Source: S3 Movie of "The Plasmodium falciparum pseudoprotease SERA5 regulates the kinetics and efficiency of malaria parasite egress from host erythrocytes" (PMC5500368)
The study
The authors use a rapamycin-inducible Cre recombinase (DiCre) to delete the SERA5 gene in blood-stage malaria parasites grown in human red blood cells, and test what the protein does around egress, the release of daughter merozoites from the host cell.

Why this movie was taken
It is a control for the rapamycin treatment. The parasites are the parental clone 1G5DC, which carries DiCre and a functional SERA5 gene with only one loxP site, so SERA5 is not floxed. They were rapamycin-treated at ring stage, matured to schizonts, then held for 4 h in compound 1 (2 µM), a reversible inhibitor of the parasite kinase PKG that stalls schizonts just before egress. The inhibitor was washed away and filming began 4.5 min after the first wash. Single panel, label-free DIC at 37°C, no fluorescent marker; one image every 5 s for 25 min. The clock, top left, counts from the start of imaging. Scale bar 10 µm.

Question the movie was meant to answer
Does rapamycin treatment by itself change whether, when or how parental schizonts undergo egress after the inhibitor is removed?

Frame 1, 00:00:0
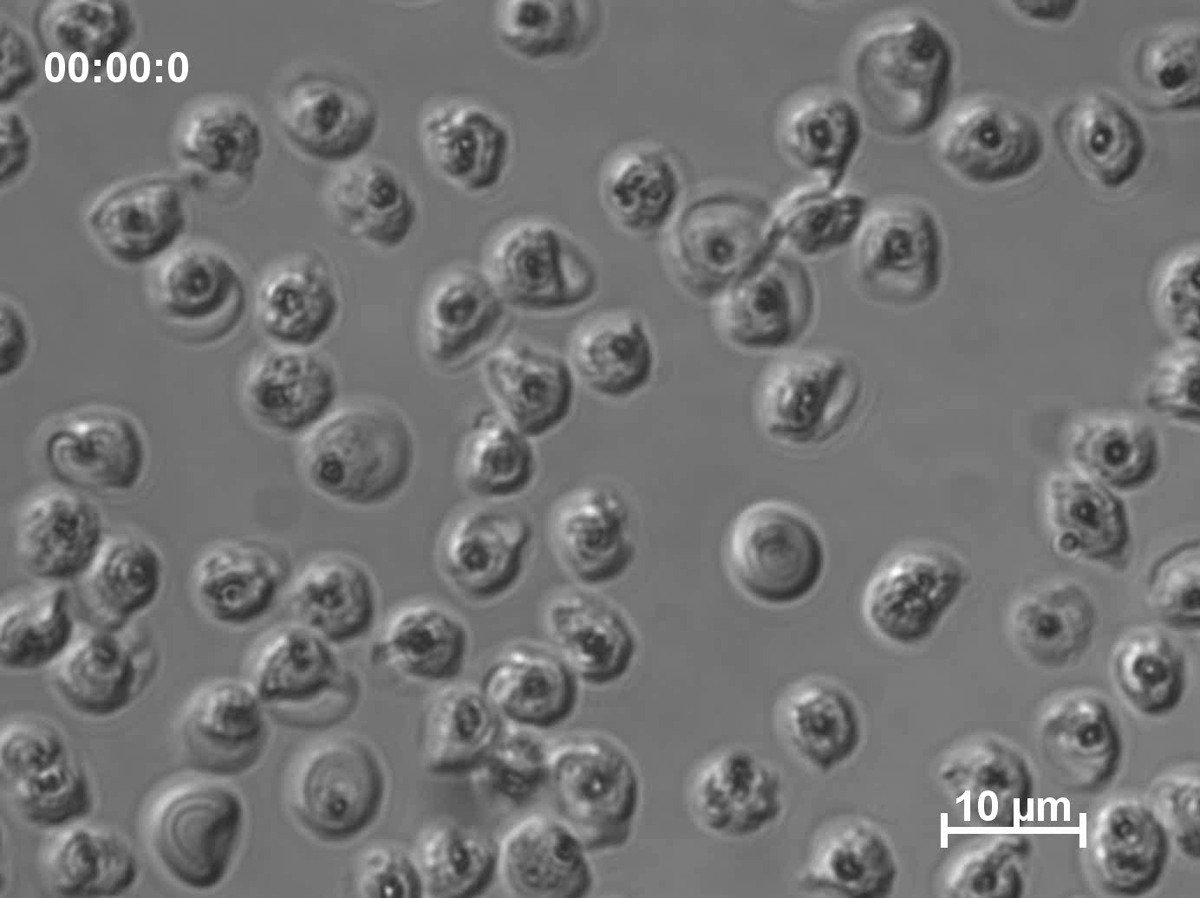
Almost every red cell here carries a mature Plasmodium falciparum schizont held just short of egress. Each is a nest of membranes: daughter merozoites packed around a dark haemozoin crystal in the old digestive vacuole, enclosed by the parasitophorous vacuole membrane and then by the red cell membrane and its cytoskeleton. The granular, lumpy texture around a compact central pigment body fits largely segmented schizonts, although DIC cannot resolve both membranes. Some parasites fill their host, while others leave a smooth crescent of red cell cytoplasm. A few large, smooth cells with a small pigment spot are probably younger parasites, and some smooth cells without pigment are probably uninfected.

From other work, rising cGMP activates PKG, which triggers discharge of the protease SUB1 into the vacuole. SUB1 cleaves SERA5 and other substrates, the vacuole membrane breaks down, and the red cell membrane ruptures minutes later. Compound 1 blocks this at PKG, so its removal should release the cohort nearly in step.

At 4.5 min after the first wash, the schizonts in view still look intact, with no obvious burst cell or scatter of free merozoites. Because these parasites keep functional SERA5, the coming egress tests whether rapamycin alone alters its timing or form.

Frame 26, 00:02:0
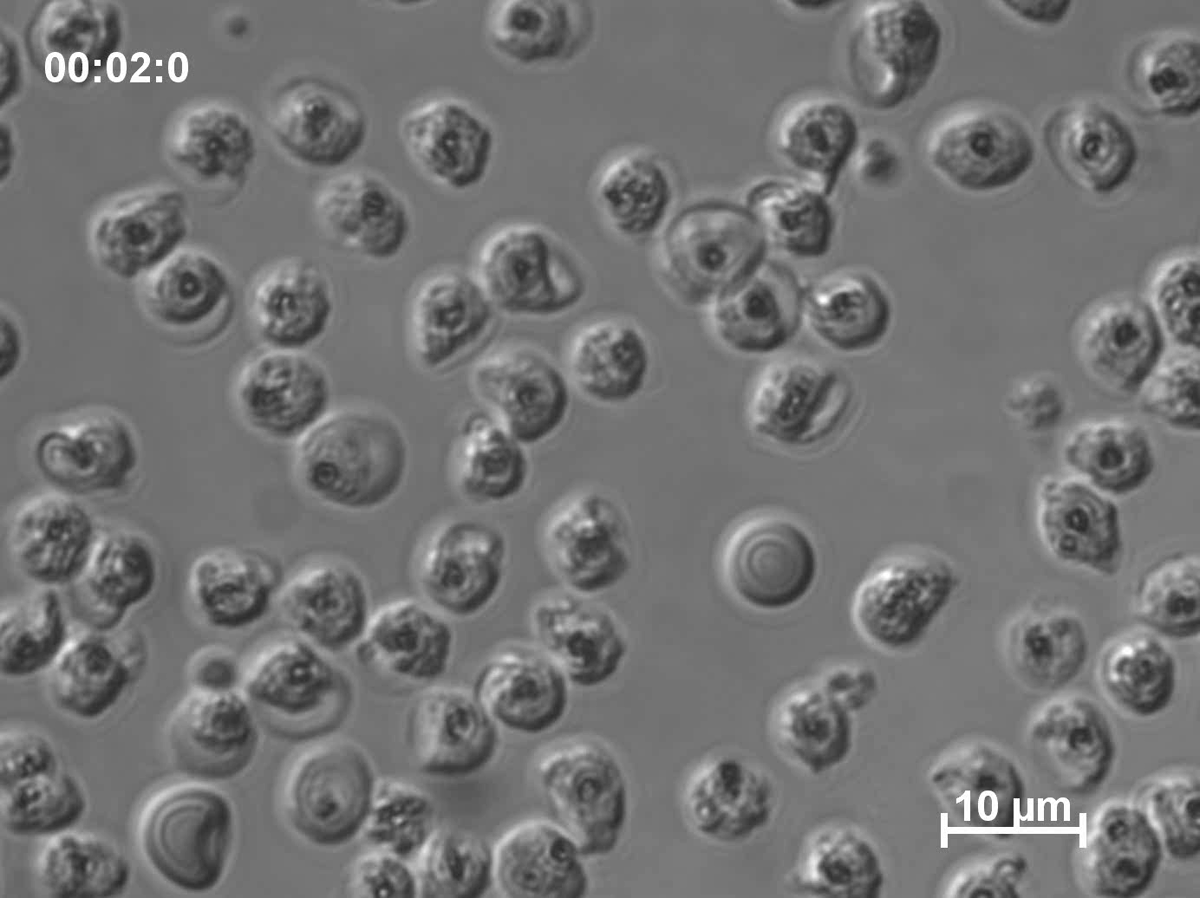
The schizonts are still in the lag between PKG release and membrane rupture. About 6.5 min after the first wash, none of those I can follow has burst, and haemozoin remains enclosed among the packed merozoites. Inhibitor washout does not open the cell directly: PKG must regain activity, SUB1 must reach the vacuole, and its substrates, including SERA5, must be cleaved. Those steps may be under way, but DIC cannot show them.

A few schizonts look slightly rounder and their pigment less distinct. This could be early vacuole rounding, known from other work to precede rupture, but tilting or a small focus change would look the same, and several cells clearly roll or shift. One tips over and shows a tapered extension; another parasitised cell settles in from outside the field.

Small bodies and clumps about 3 µm across drift in between the cells rather than bursting from them. They are probably debris or merozoite clumps from earlier ruptures elsewhere, so they do not mark egress here.

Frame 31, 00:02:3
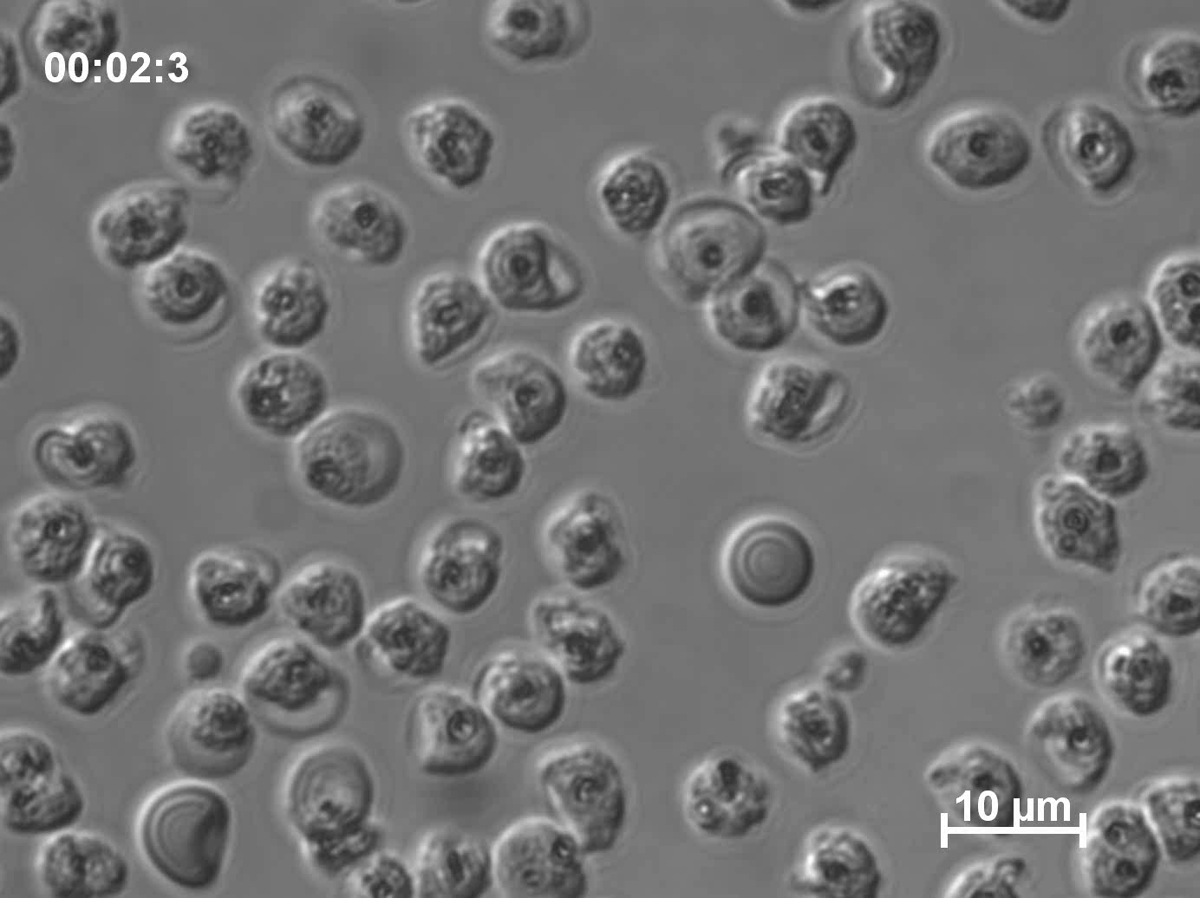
The schizonts remain in the lag before egress: about 7 min after the first wash, I can see no definite rupture. Merozoites stay packed around their haemozoin, and the hosts that had a smooth crescent of red cell cytoplasm keep it, with no sign of collapse or leakage. The slight rounding I suggested earlier has not clearly progressed, so it does not yet mark the start of egress. PKG may already be active again and SUB1 cleaving SERA5, but neither would show in DIC until the membranes change.

What moves here is mostly passive. A small body drifts past the schizont with the tapered extension and comes to rest against its neighbour, which shifts as well. Near the lower edge, a compact granular cluster that already lay beside a large, smooth red cell slides under it and overlaps its rim. That red cell contains a small dark spot, so it probably carries a younger parasite. The cluster moves as a clump, without the sudden outward scatter expected of a bursting schizont, so it is probably a small schizont or a merozoite cluster from an earlier rupture.

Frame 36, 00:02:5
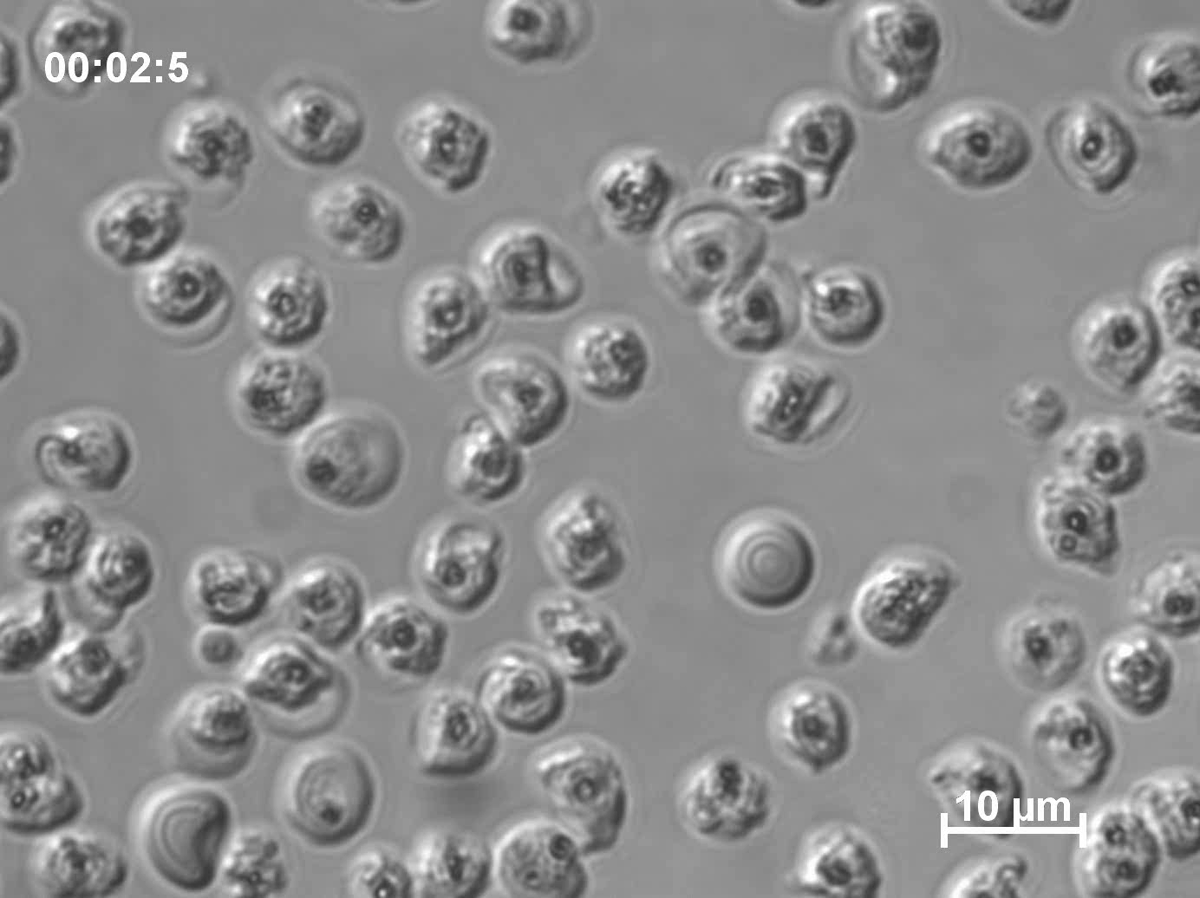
The schizonts are still in the pre-rupture lag, about 7.4 min after the first wash. None that I can follow bursts, and merozoites remain packed around their haemozoin inside hosts that keep their outlines and crescents of red cell cytoplasm. Pigment and merozoite edges look crisper across the whole field at once, as the whole image brightens, which points to a focus or illumination shift rather than vacuole breakdown. PKG and SUB1 may be active by now, but the membranes do not yet show it.

The loose material keeps drifting. The small body I described as coming to rest beside the tapered schizont's neighbour has left it and crossed to the next schizont, and the granular cluster near the lower edge has slid off the younger infected cell and now lies beside the notched red cell. Neither contact held, so both look passive, with no sign of merozoite invasion.

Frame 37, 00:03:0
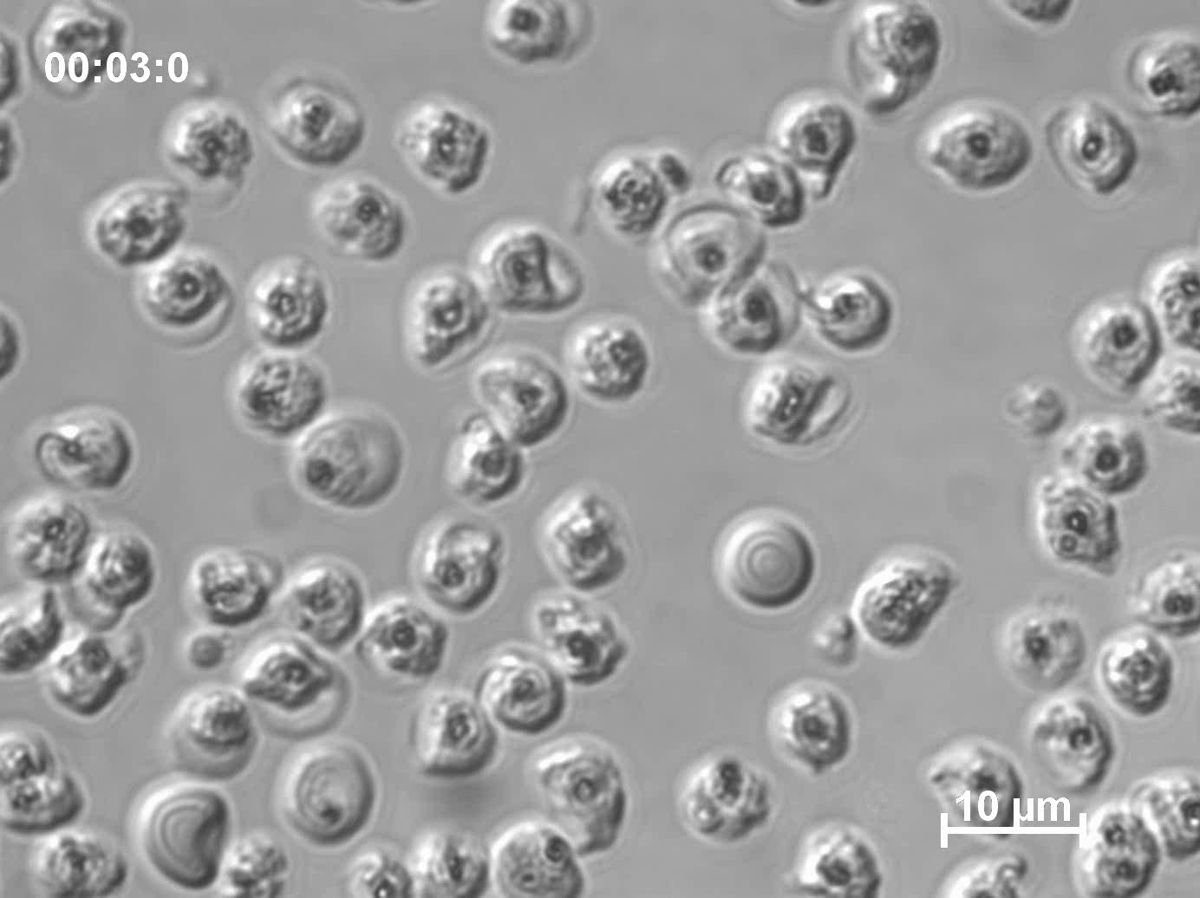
The schizonts remain in the pre-rupture lag, about 7.5 min after the first wash. None that I can follow bursts, and the haemozoin stays enclosed among packed merozoites, so any renewed PKG and SUB1 activity has not yet opened the membranes.

The clearest changes are in two hosts that alter outline while keeping their parasites inside. The schizont just right of the central pair of overlapping cells now shows a dark, curved fold tapering toward its neighbour, and one near the top edge shows a narrower, hooked tail. Both probably rolled to present a fold of host membrane edge-on. A local change in red cell shape before egress is possible, but no contents escape to support it.

The drifting body now sits beside its new schizont as a sharp, two-lobed structure about 3 µm long. It could be a merozoite pair or debris from an earlier rupture. That schizont remains intact, so there is no sign the body came from it.

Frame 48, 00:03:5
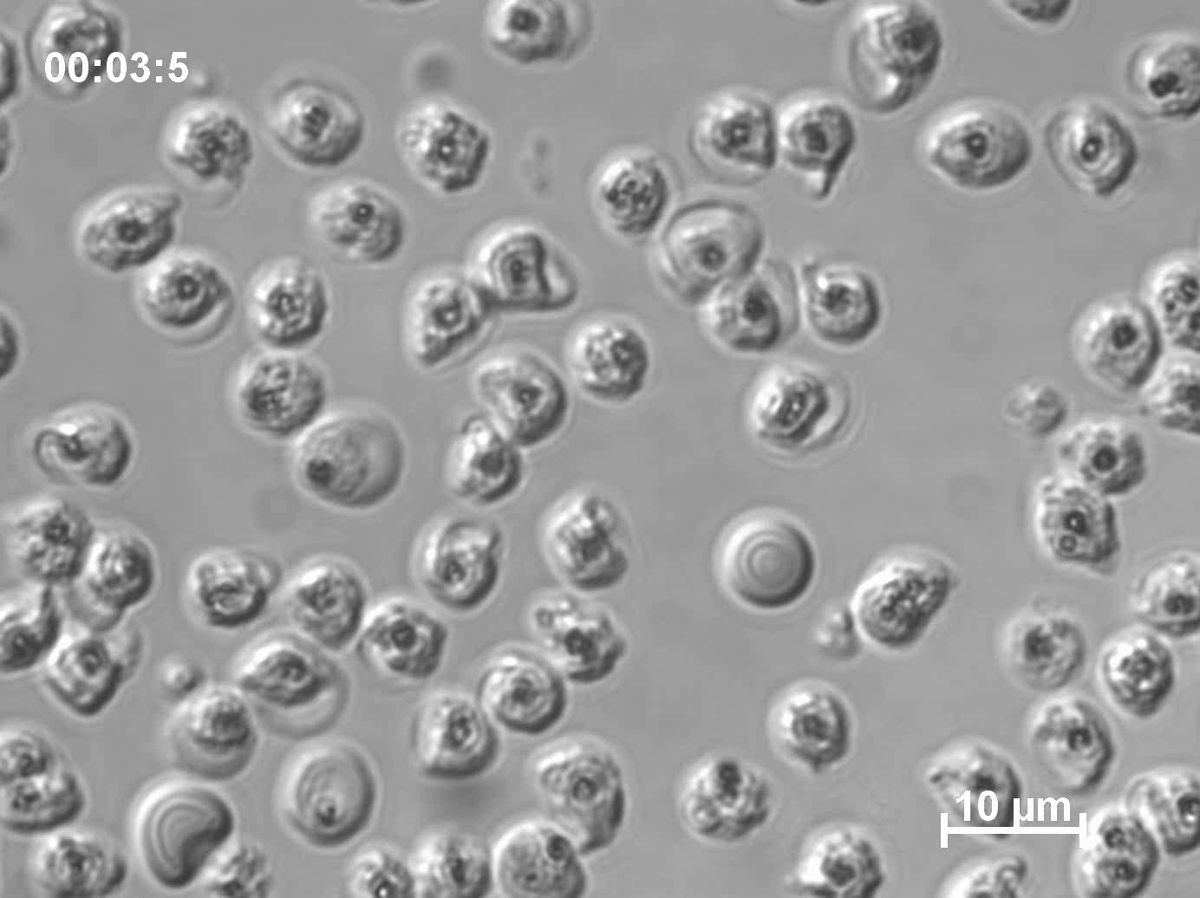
The schizonts remain in the pre-rupture lag, now about 8.4 min after the first wash. None that I can follow has burst, and haemozoin still sits among packed merozoites, so the vacuole and red cell membranes have not visibly failed. PKG and SUB1 could already be acting upstream of that failure.

The dark, tapering fold on the schizont right of the central pair has shortened to a small spur at its rim, with no loss of contents. That supports my guess that rolling presented a membrane fold edge-on, although a reversible change in host shape is still possible. The hooked tail near the top persists. Its neighbour has turned and moved up beside it, keeping its parasite enclosed.

The two-lobed body left its schizont early in the interval without entering it, so that contact was also passive. Faint, out-of-focus bodies still drift between cells, and none traces back to a rupture here. So far, these rapamycin-treated parental parasites show no premature egress.

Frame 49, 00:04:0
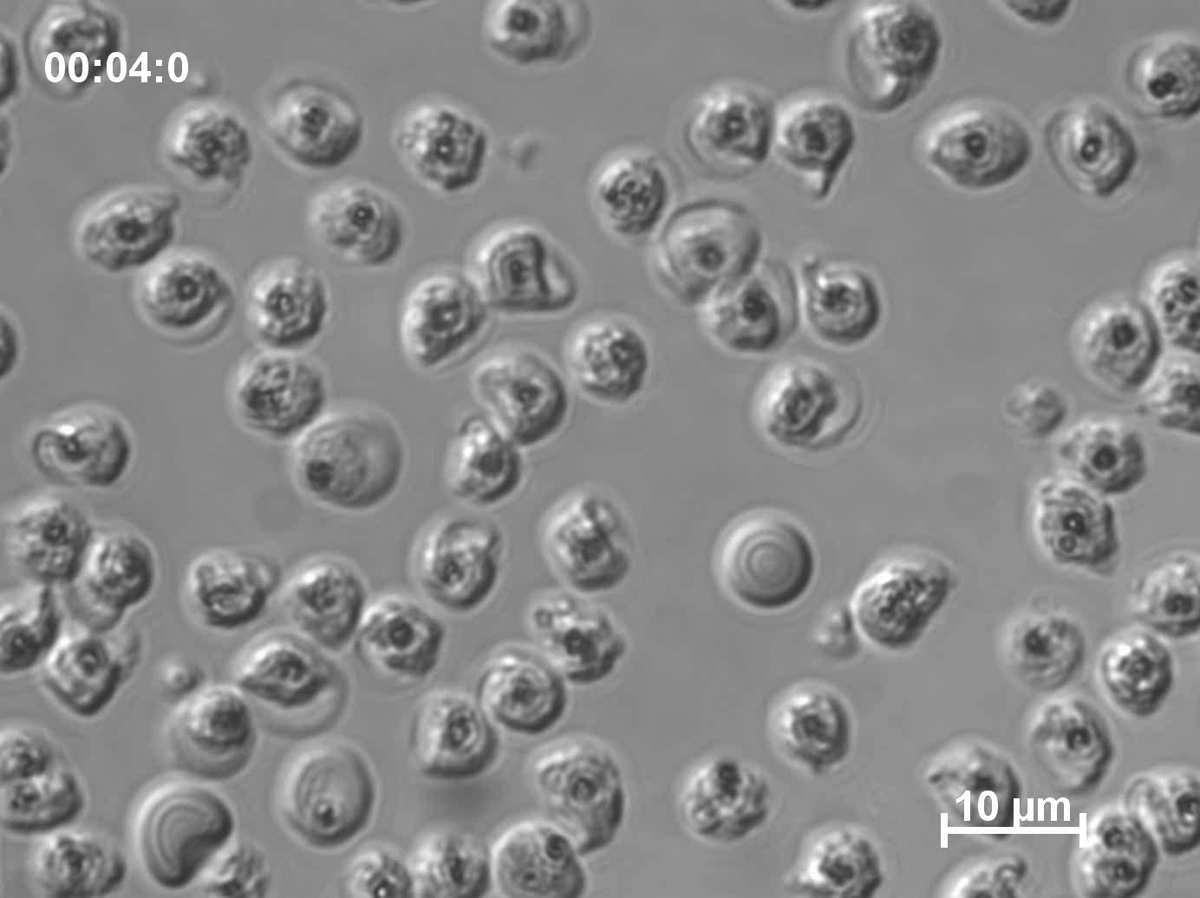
The schizonts remain in the pre-rupture lag, about 8.5 min after the first wash, and nothing decisive changes over these few seconds. Every parasite I can follow keeps its merozoites packed around haemozoin, and the hosts with a crescent of red cell cytoplasm retain it. The membranes have therefore not visibly failed, although PKG and SUB1 could already be working upstream.

One schizont below the central overlapping pair shifts slightly within the field and its pigment looks rearranged, but its clear crescent persists, so it has probably just rolled. The hooked tail near the top is also unchanged, which argues against a rapid membrane collapse there.

A faint, out-of-focus body has drifted close to an intact schizont near the top. It approached from the medium, so it is not a merozoite released by that cell.

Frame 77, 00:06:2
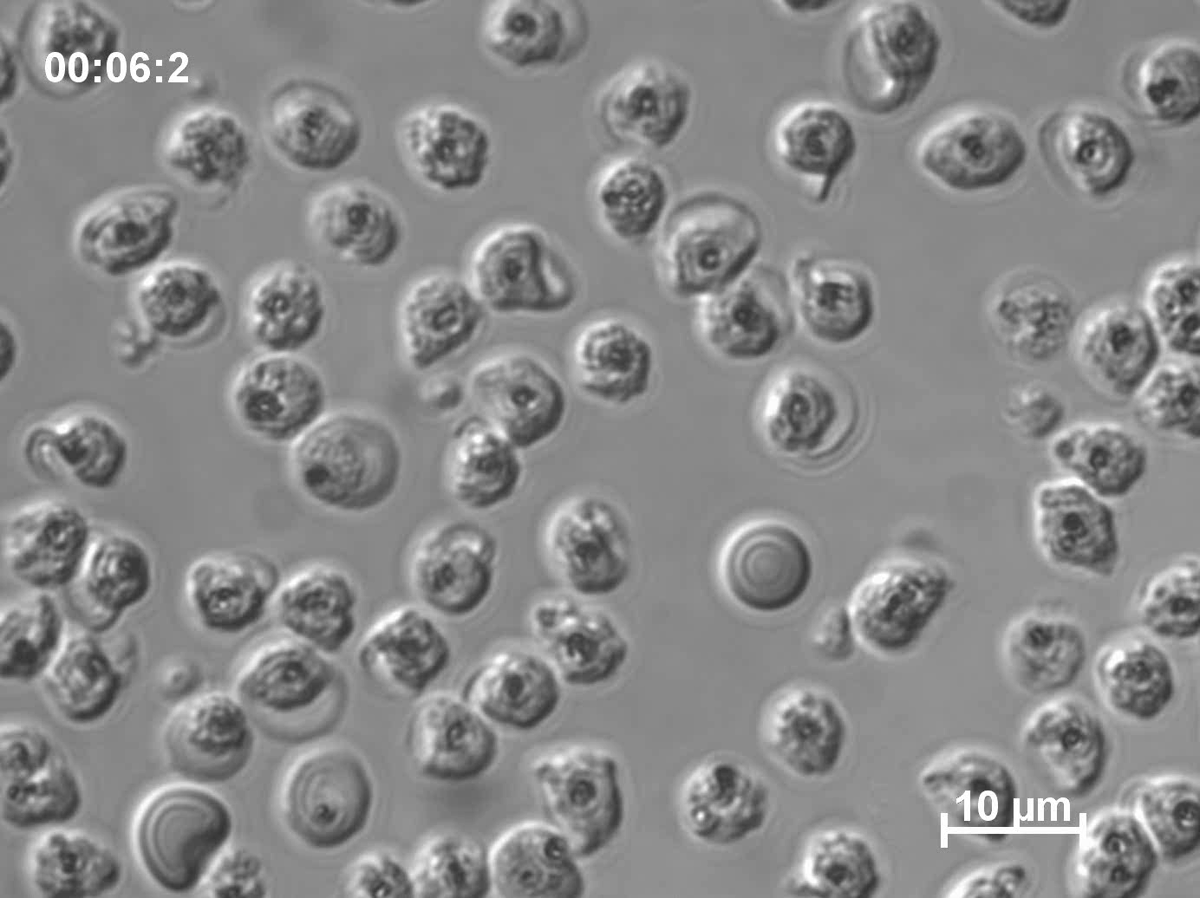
The cohort is still in the pre-rupture lag, about 10.8 min after the first wash. Every schizont I can follow keeps its merozoites packed around haemozoin, and the crescents of host cytoplasm persist, so neither progressive rounding nor membrane failure is visible. PKG and SUB1 may be active by now, but DIC would not show it.

New material does settle in. A loose, granular cluster, nearly schizont-sized, drifts in from the right edge and comes to rest in open medium. It is fainter and lacks a compact pigment body, so it is probably a merozoite cluster or the remains of a parasite disrupted elsewhere. Smaller bodies sink into focus beside two schizonts on the left and near the centre. Their arrival could reflect egress outside the field, but stirred-up older debris is equally plausible.

The hooked-tail host keeps its tail after its neighbour moves away, so that contact was not holding the tail in place. The spur on the schizont right of the central pair changes shape and partly reverts, consistent with rolling.

